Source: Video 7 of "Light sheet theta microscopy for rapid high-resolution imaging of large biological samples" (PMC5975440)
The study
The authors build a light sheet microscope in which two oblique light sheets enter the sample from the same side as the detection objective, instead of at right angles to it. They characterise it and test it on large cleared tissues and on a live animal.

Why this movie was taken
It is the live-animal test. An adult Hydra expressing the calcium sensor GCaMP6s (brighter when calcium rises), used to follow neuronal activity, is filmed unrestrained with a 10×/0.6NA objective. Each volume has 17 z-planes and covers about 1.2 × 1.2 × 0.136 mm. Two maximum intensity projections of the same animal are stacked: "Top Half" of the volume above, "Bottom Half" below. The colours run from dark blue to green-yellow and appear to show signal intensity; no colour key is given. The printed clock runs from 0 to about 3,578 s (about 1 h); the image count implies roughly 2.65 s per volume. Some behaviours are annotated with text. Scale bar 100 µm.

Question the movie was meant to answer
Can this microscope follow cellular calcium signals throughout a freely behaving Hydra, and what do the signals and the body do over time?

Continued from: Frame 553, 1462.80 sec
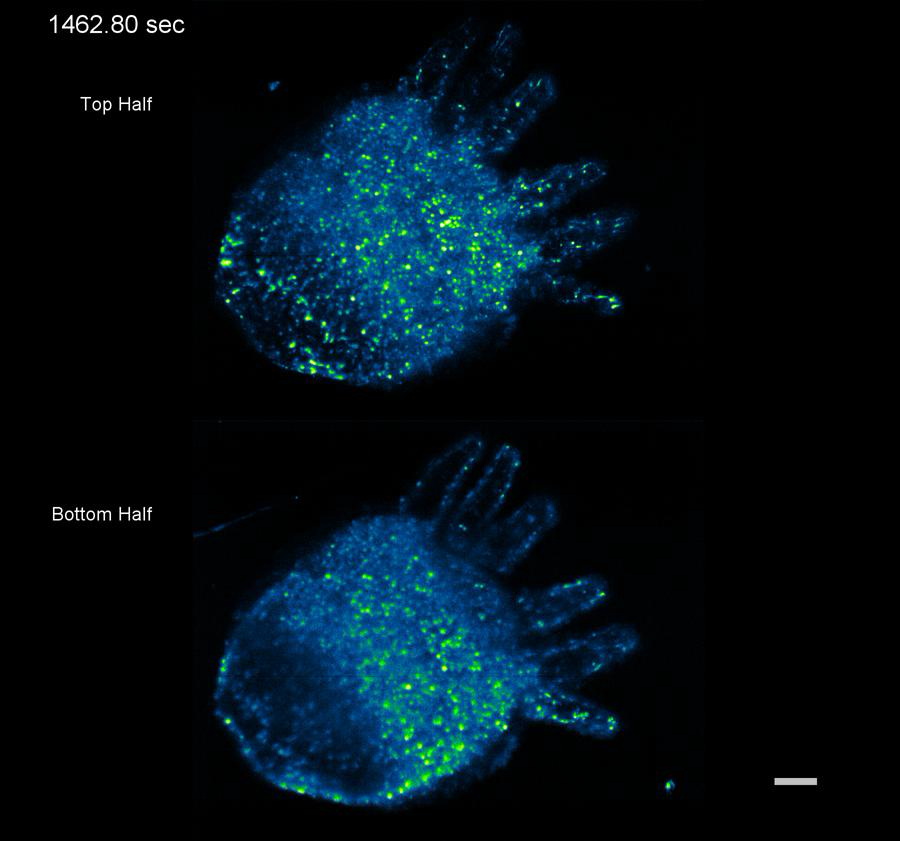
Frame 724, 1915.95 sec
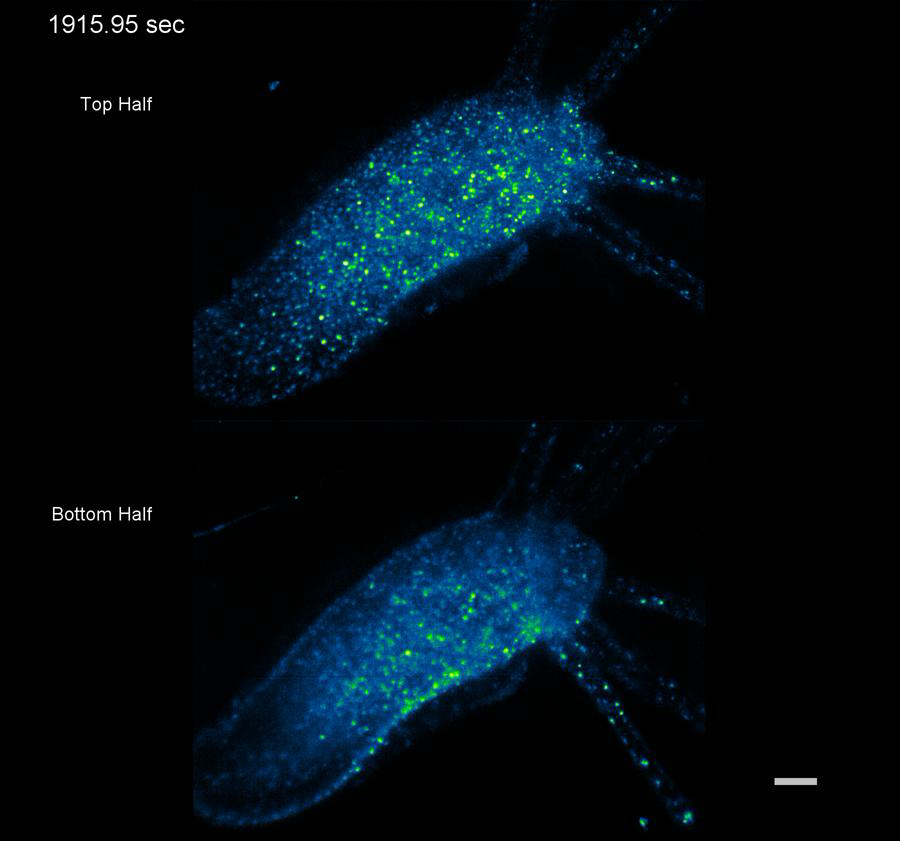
The Hydra relaxes from the second contraction into an extended posture and holds it, the longest stretch without a contraction so far. By 1534 s the foot cells have dimmed, the column is oblong and the tentacles already reach out of the field. The body then lengthens and narrows over minutes until its foot end leaves the field, and it barely changes between 1836 and 1916 s. Shortening takes seconds, so lengthening probably reflects ectodermal fibres relaxing, with endodermal circular tone or cavity pressure slowly restoring length.

The foot cells stay dim throughout, so no contraction burst interrupts the hold. In other work, another ectodermal net, RP1, fires during elongation (PMC7452734); no column-wide synchronous flash shows it here, though brief flashes in a few cells, like those seen in the first extension, would be easy to miss.

Individual mid-column cells remain bright for minutes in the same relative positions, so most of this signal is expression or resting calcium rather than bursts. The lower half dims gradually. A stationary particle outside the animal has lost about 45% of its brightness since the start, so photobleaching probably contributes, along with changes in wall depth.

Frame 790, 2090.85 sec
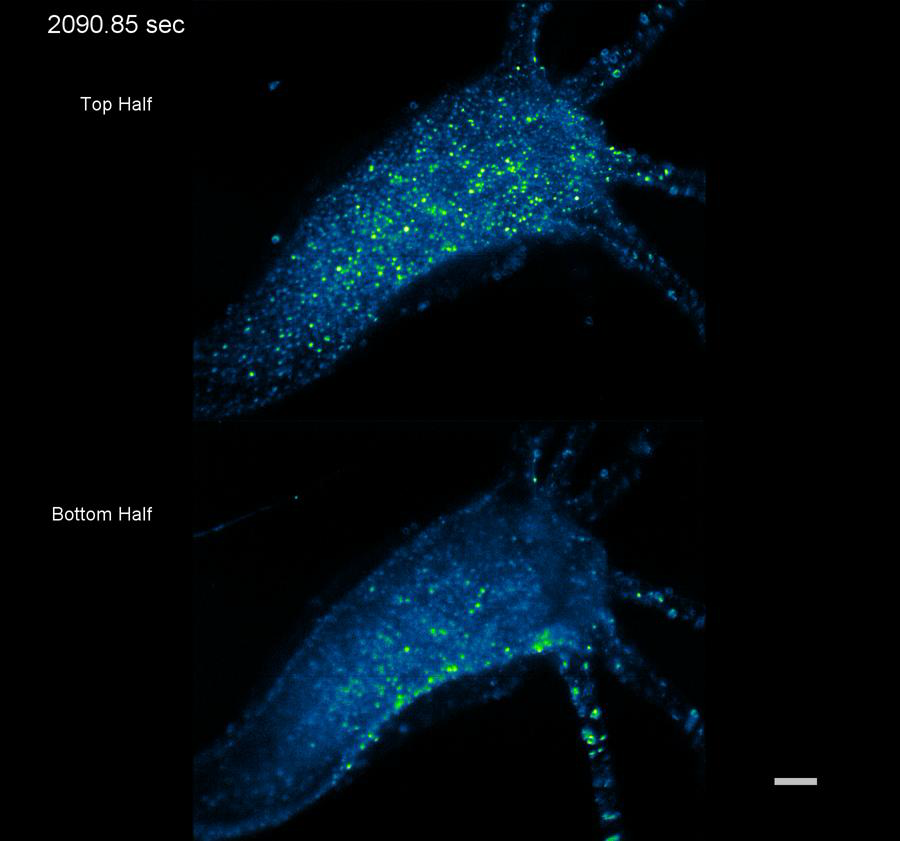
The Hydra stays extended with no contraction burst in view, then moves its tentacles and head before the column shortens. Until 2059 s the column only lengthens slowly, its foot end slipping further out of the field; landmark cells toward the foot drift aborally while mid-column cells hardly move, so the stretch is mainly in the lower body. Cells in the visible lower body remain dim throughout.

From 2059 s the column broadens slightly, from about 0.43 to 0.48 mm in the lower half, and a crease forms beneath the head. By 2091 s the tentacles are thicker, with broader bases, and one has swung to a new angle and appears as repeated bands, so it moved during the scan. Local shortening of tentacle ectodermal muscle probably causes this. It could be a separate head movement, which in other work accompanies activity in a net at the tentacle bases (PMC10942621), or the first stage of a longitudinal contraction. With the foot out of view its neurons cannot decide between these, and no synchronous ring flash identifies the tentacle-base net.

Tentacle cells look larger and brighter, many ring-shaped, supporting nematocytes among the labelled cells; thickening and movement in depth could account for their gain without calcium. The patch beside the tentacle base intensifies, perhaps through crowding, while fewer lower mid-column cells are bright.

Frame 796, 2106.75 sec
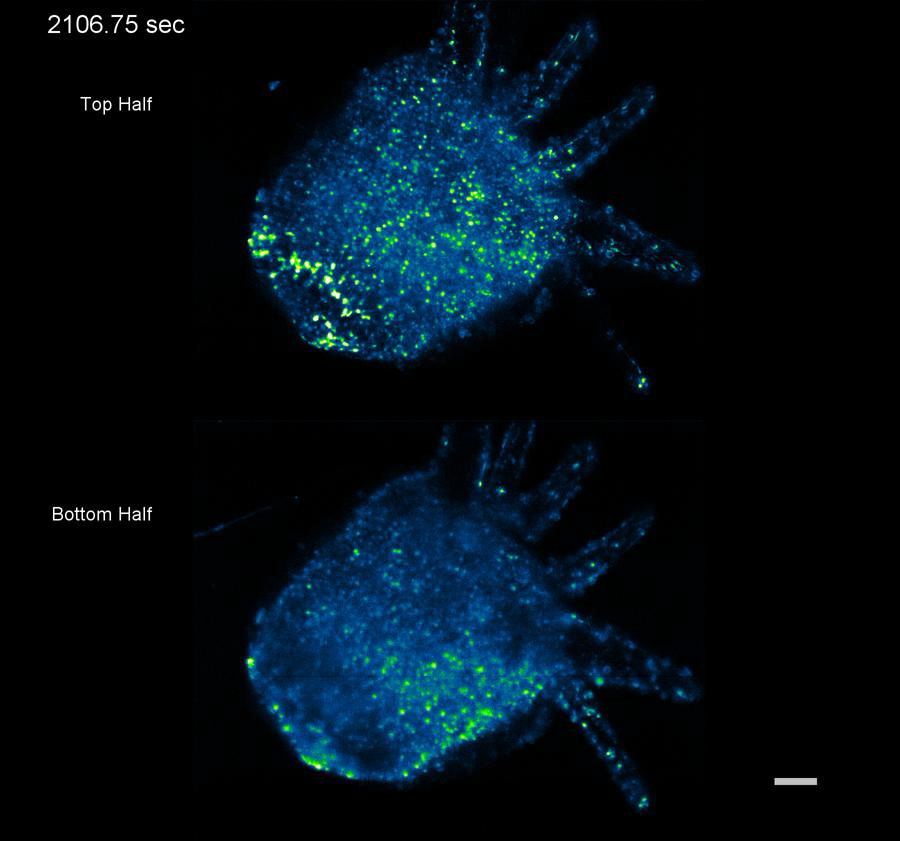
The Hydra ends its longest extended phase seen so far with a strong longitudinal contraction, about 640 s after the last burst began. The column shortens from at least 1.1 mm to about 0.85 mm in the first 8 s, then more slowly to about 0.75 mm as it rounds up and the tentacles become short fingers.

Foot cells are intensely bright mid-contraction, streaked by fast movement, along with the lower rim. This is the strongest foot signal so far. By 2107 s the upper ones are sharp and still bright around a dimmer aboral end, while the rim is fading. Contraction-burst neurons, known to be dense near the foot, are therefore probably still firing or slowly clearing calcium as shortening ends.

The tentacle thickening at 2091 s leads straight into this contraction, so it was probably its first stage, with the foot then still out of view.

Lower mid-column cells brighten on one flank as the tentacle-base patch loses its outline; wall unfolding into the light probably explains this better than firing.

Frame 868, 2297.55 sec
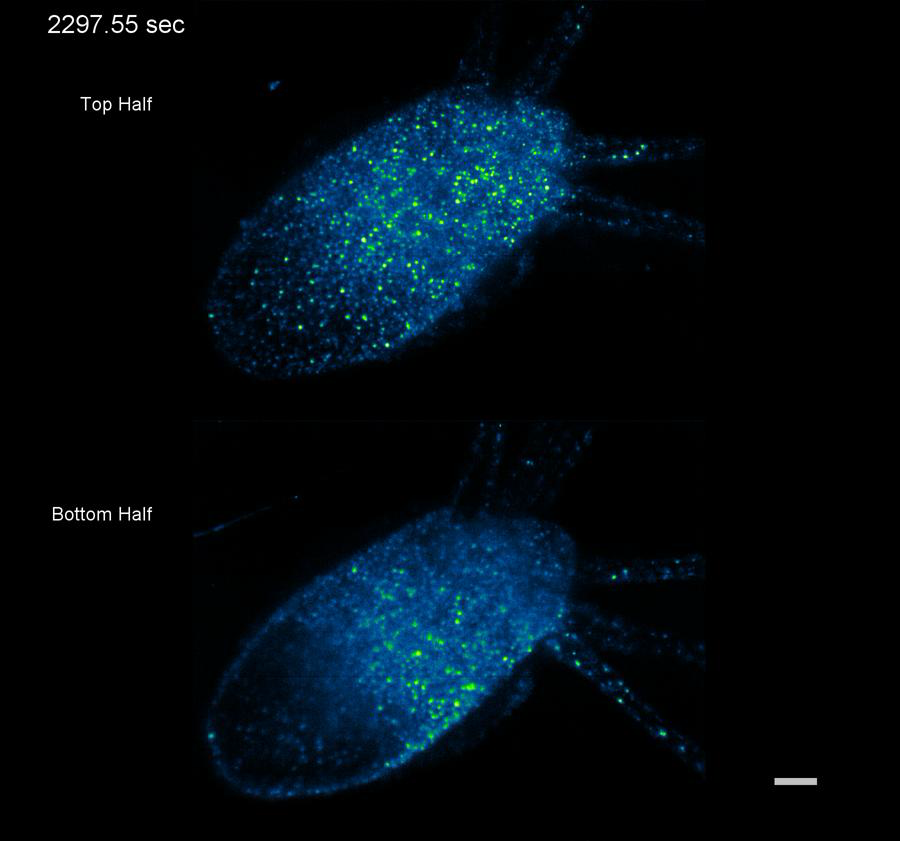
The Hydra relaxes, contracts again, then settles into a steady extended posture. Foot cells stay bright for about 30 s, until 2131 s, and by 2139 s have dimmed as the column becomes oblong. Small groups at the aboral end flicker on at 2146 s and again at 2170 s while the column is still long, as at 469 and 803 s, so contraction-burst neurons are probably resuming. At 2178 s the column has shortened and broadened with a weaker arc of lit foot cells, and by 2202 s these are dim while the body is still short. It is oblong again by 2234 s and about 1 mm long at 2298 s.

These contractions begin roughly 75 s apart, after a long quiet stretch, resembling the close pair near 1375 and 1463 s. The pacemaker may favour paired bursts after long extension, but two examples are weak evidence. The second contraction recruits fewer or weaker foot cells than the first.

Mid-column cells on one flank in the lower half become more widely spread as the body changes shape, then hold the same arrangement from 2234 s. This supports wall displacement and steady expression or resting calcium rather than synchronous firing.

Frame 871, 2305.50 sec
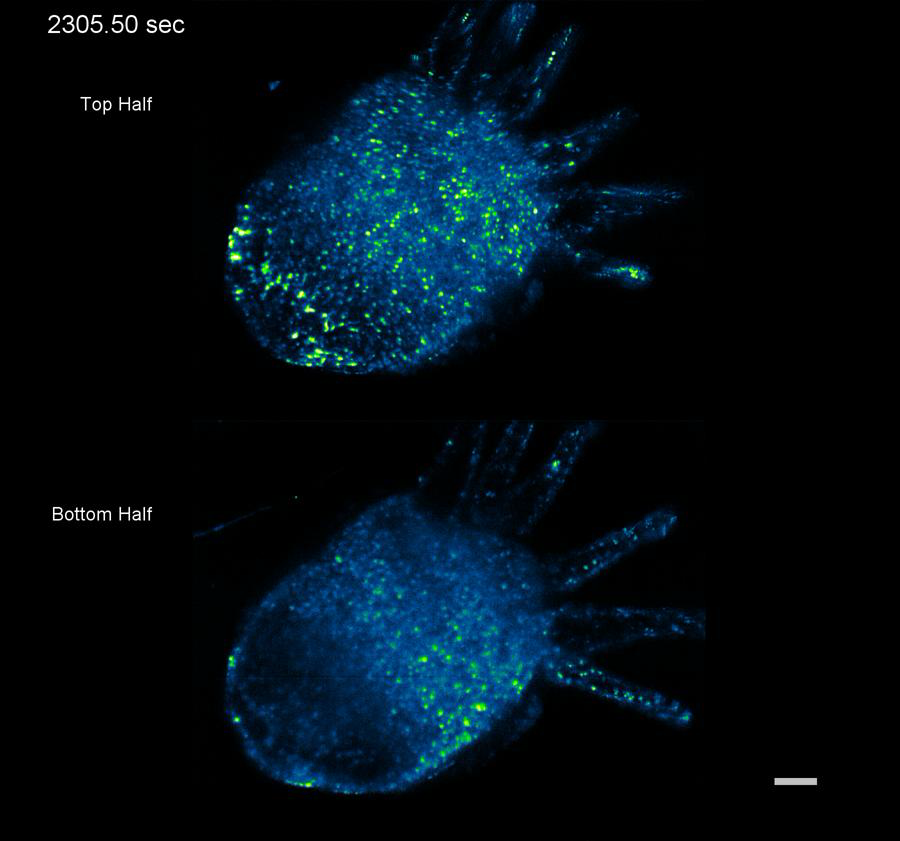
The Hydra abruptly ends its extended hold with another longitudinal contraction. In 8 s the column shortens from about 1.0 to 0.85 mm and broadens, most visibly near the head, where one flank bulges into a shoulder. Cells on that shoulder are streaked while those nearer the foot are sharper, so the head end is probably still moving as ectodermal fibres pull against the fluid-filled cavity. Several tentacles shorten, bringing tips into view.

Foot cells that were dim now form an arc of bright clusters around a dimmer aboral end, and a few points light along the lower rim. Contraction-burst neurons have probably fired together again; crowding alone is unlikely, since the bright mid-column cells mostly keep their arrangement and brightness. A cluster brightens at one tentacle tip, but shortening could have packed those cells together.

This is the third contraction in about 215 s, roughly 130 s after the 2170 s onset, so the cluster after the long quiet phase is not simply the pair I suggested.

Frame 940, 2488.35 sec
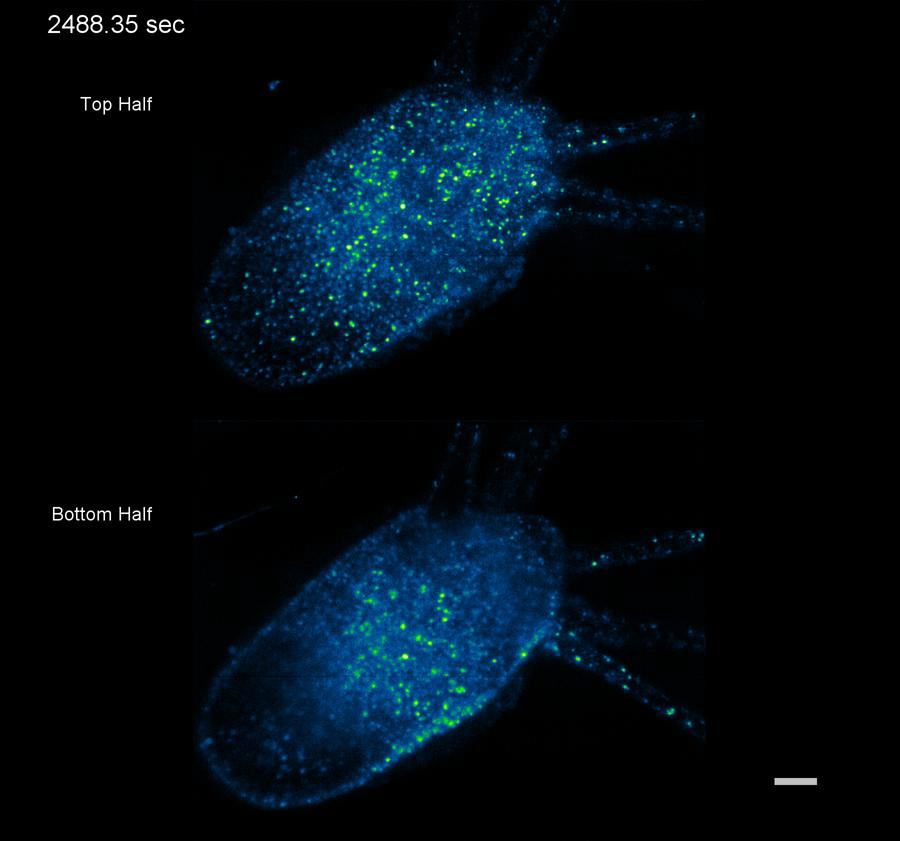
The Hydra finishes this contraction and relaxes into a quiet extended posture, in stages. At 2337 s the column is short and broad, with an uneven, puckered aboral wall, probably compressed by ectodermal shortening, yet most foot cells have already faded. By 2369 s the tentacles reach far out while the column is still round, so the tentacles relax ahead of the body, as after several earlier contractions. The column then lengthens to nearly 1 mm by 2425 s and changes little afterwards, suggesting that ectodermal relaxation is largely complete.

No synchronous foot brightening recurs in the sampled views, so contraction-burst activity has probably paused after the three close contractions. One isolated cell at the aboral edge stays bright through the later views, more like steady signal than a net-wide burst.

Mid-column cells in the lower half spread apart as the column lengthens, then keep their pattern and brightness from 2425 s. The wall carries them passively, again suggesting expression or resting calcium rather than bursts.

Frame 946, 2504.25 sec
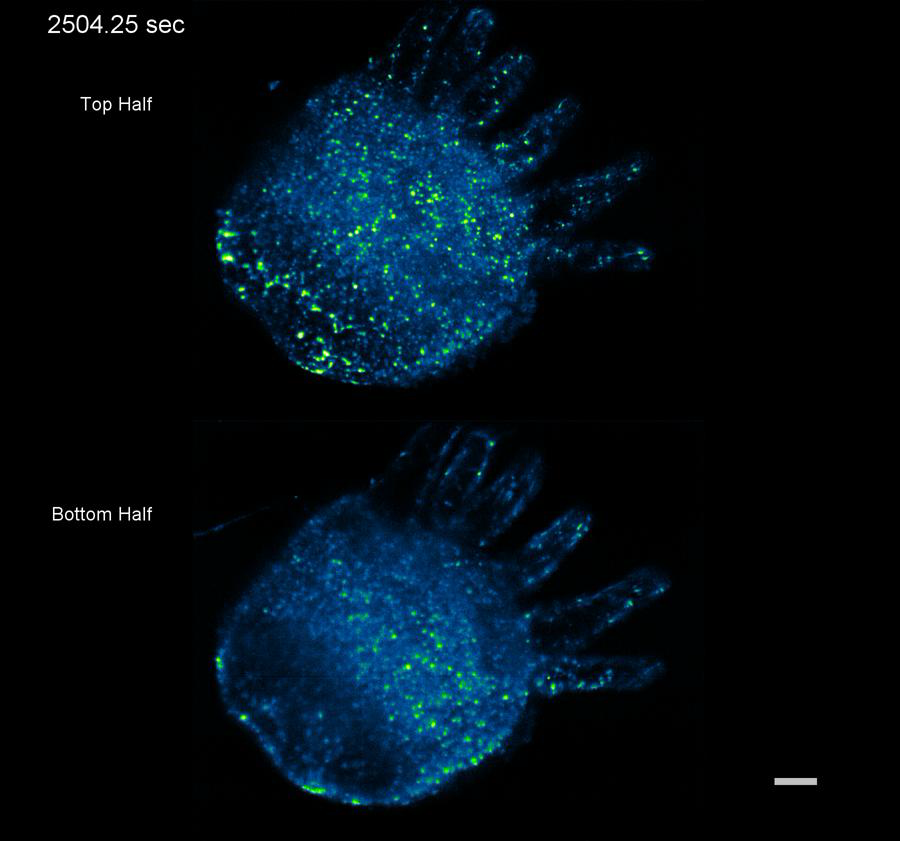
The Hydra ends its quiet hold with another longitudinal contraction, about 190 s after the last burst seen. In the first 8 s the column shortens from roughly 0.95 to 0.8 mm and broadens; by 2504 s it is nearly round and the tentacles are short fingers. Streaked cells at the head and tentacles mid-contraction show the pull still under way.

Dim foot cells become a bright arc by 2496 s and remain lit, though slightly weaker, at 2504 s, so contraction-burst neurons probably keep firing or are slowly clearing calcium. The lower rim shows only scattered bright points at first, then patches, as at 469–477 s, which again fits scan timing or wall moving into the light. Thin bright lines now link some foot cells, perhaps neurites, supporting their neuronal identity. The aboral wall dents inward between bright clusters, probably buckling under uneven ectodermal shortening.

Upper mid-column cells pack closer with no matching gain, again arguing against crowding alone at the foot.

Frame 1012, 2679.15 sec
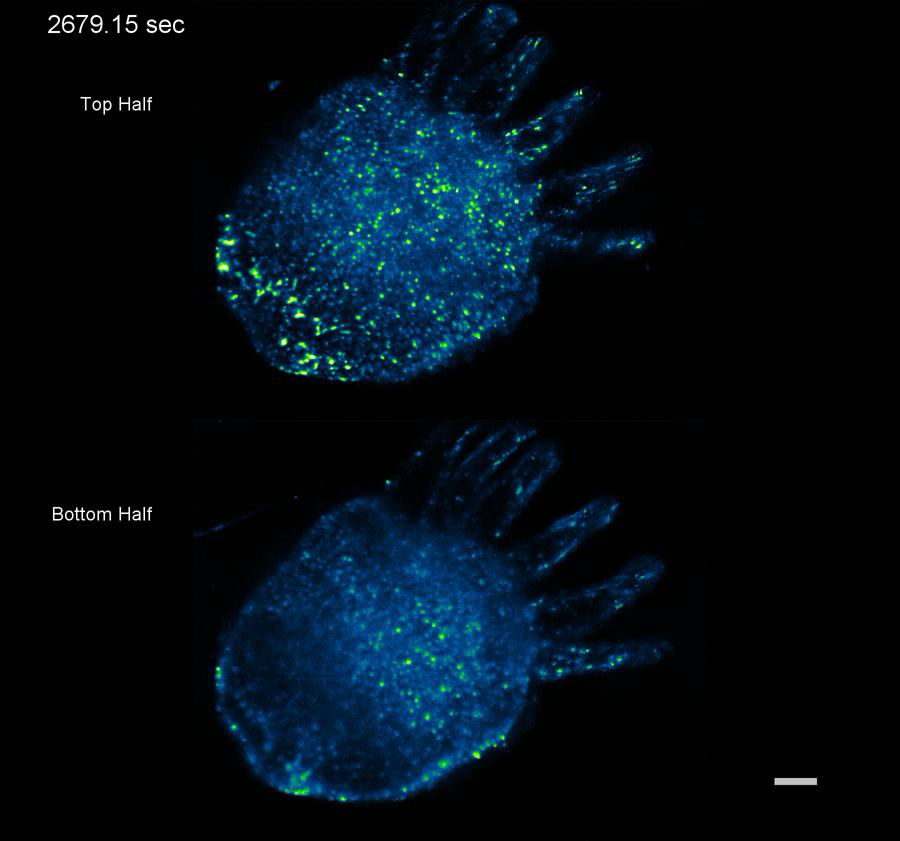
The Hydra completes one full relaxation and then contracts again. At 2536 s the column is still round and many foot cells have dimmed, but some stay bright about 40 s after they lit. GCaMP6s should clear within seconds, so contraction-burst neurons probably kept spiking. The aboral dent persists as they fade, so the wall recovers later than calcium. With foot cells dim by 2560 s, the column lengthens to nearly 1 mm by 2624 s and then holds.

Between 2647 and 2679 s it shortens again to about 0.75 mm. A closely similar arc of foot clusters relights, with linking lines, supporting repeated recruitment of one fixed network. Bursts are again roughly 150–185 s apart. Doubled, streaked tentacle cells suggest the tentacles are still moving.

Mid-column cells in the lower half hold their pattern during extension, yet fewer are bright now than in the similarly rounded body at 2504 s. Wall depth or slow calcium changes could explain this; overall shape alone cannot.

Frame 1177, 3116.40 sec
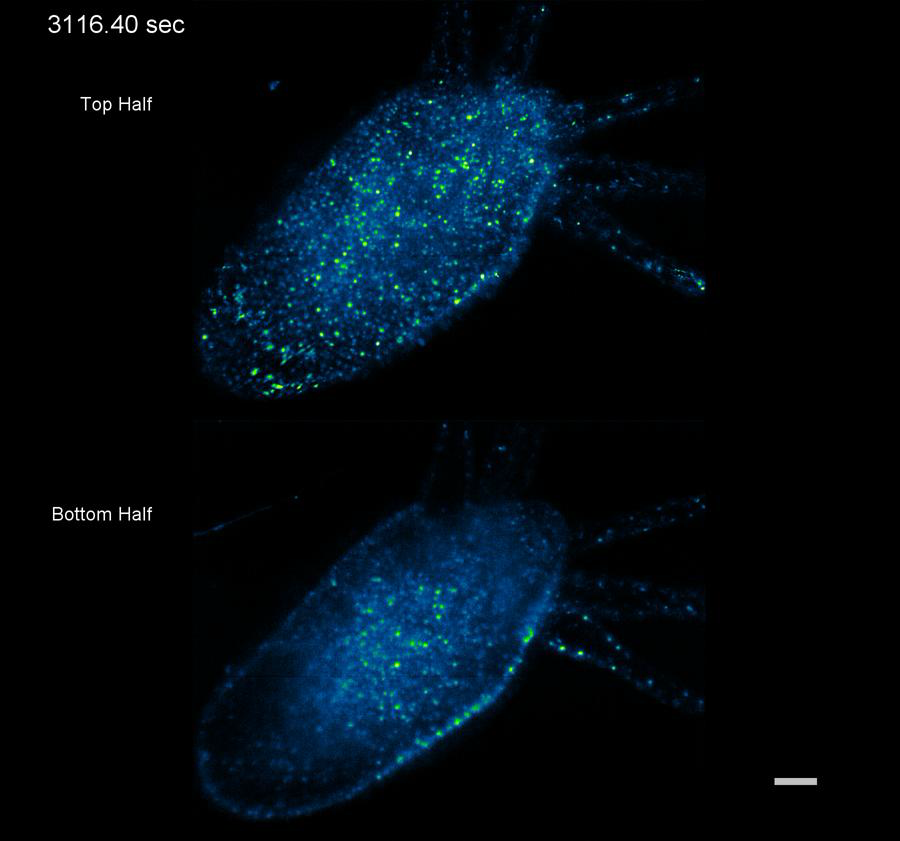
The Hydra completes another contraction cycle and is now probably starting the next. The foot cells first fade by about 2711 s, relight at 2727 s while the column is still round and go dim again by 2743 s, so one contraction can contain more than one phase of contraction-burst firing. By 2751 s the column is still round with foot cells dim; it is oblong by 2822 s. At 2902 s a moderate arc of foot cells relights and the tentacles shorten; the arc is brightest near 2918 s and dim by 2957 s, yet the column is still round at 2973 s. It then lengthens to about 1 mm.

Now foot cells in the upper half brighten again while the column is still long and the tentacles outstretched, so contraction-burst calcium rises before major shortening. Many are streaked roughly along the body axis while mid-column cells stay round, so ectodermal pulling may begin near the foot, although neurites could add to the streaks. In other work the foot's motor neurons fire first, at the onset of a contraction burst, with the body circuit joining later (PMC8144215). The dim lower rim again fits scan timing.

Contractions start roughly 215–230 s apart, with no foot burst between 2957 and 3108 s. A bright mid-column group toward the head persists throughout, supporting steady signal.

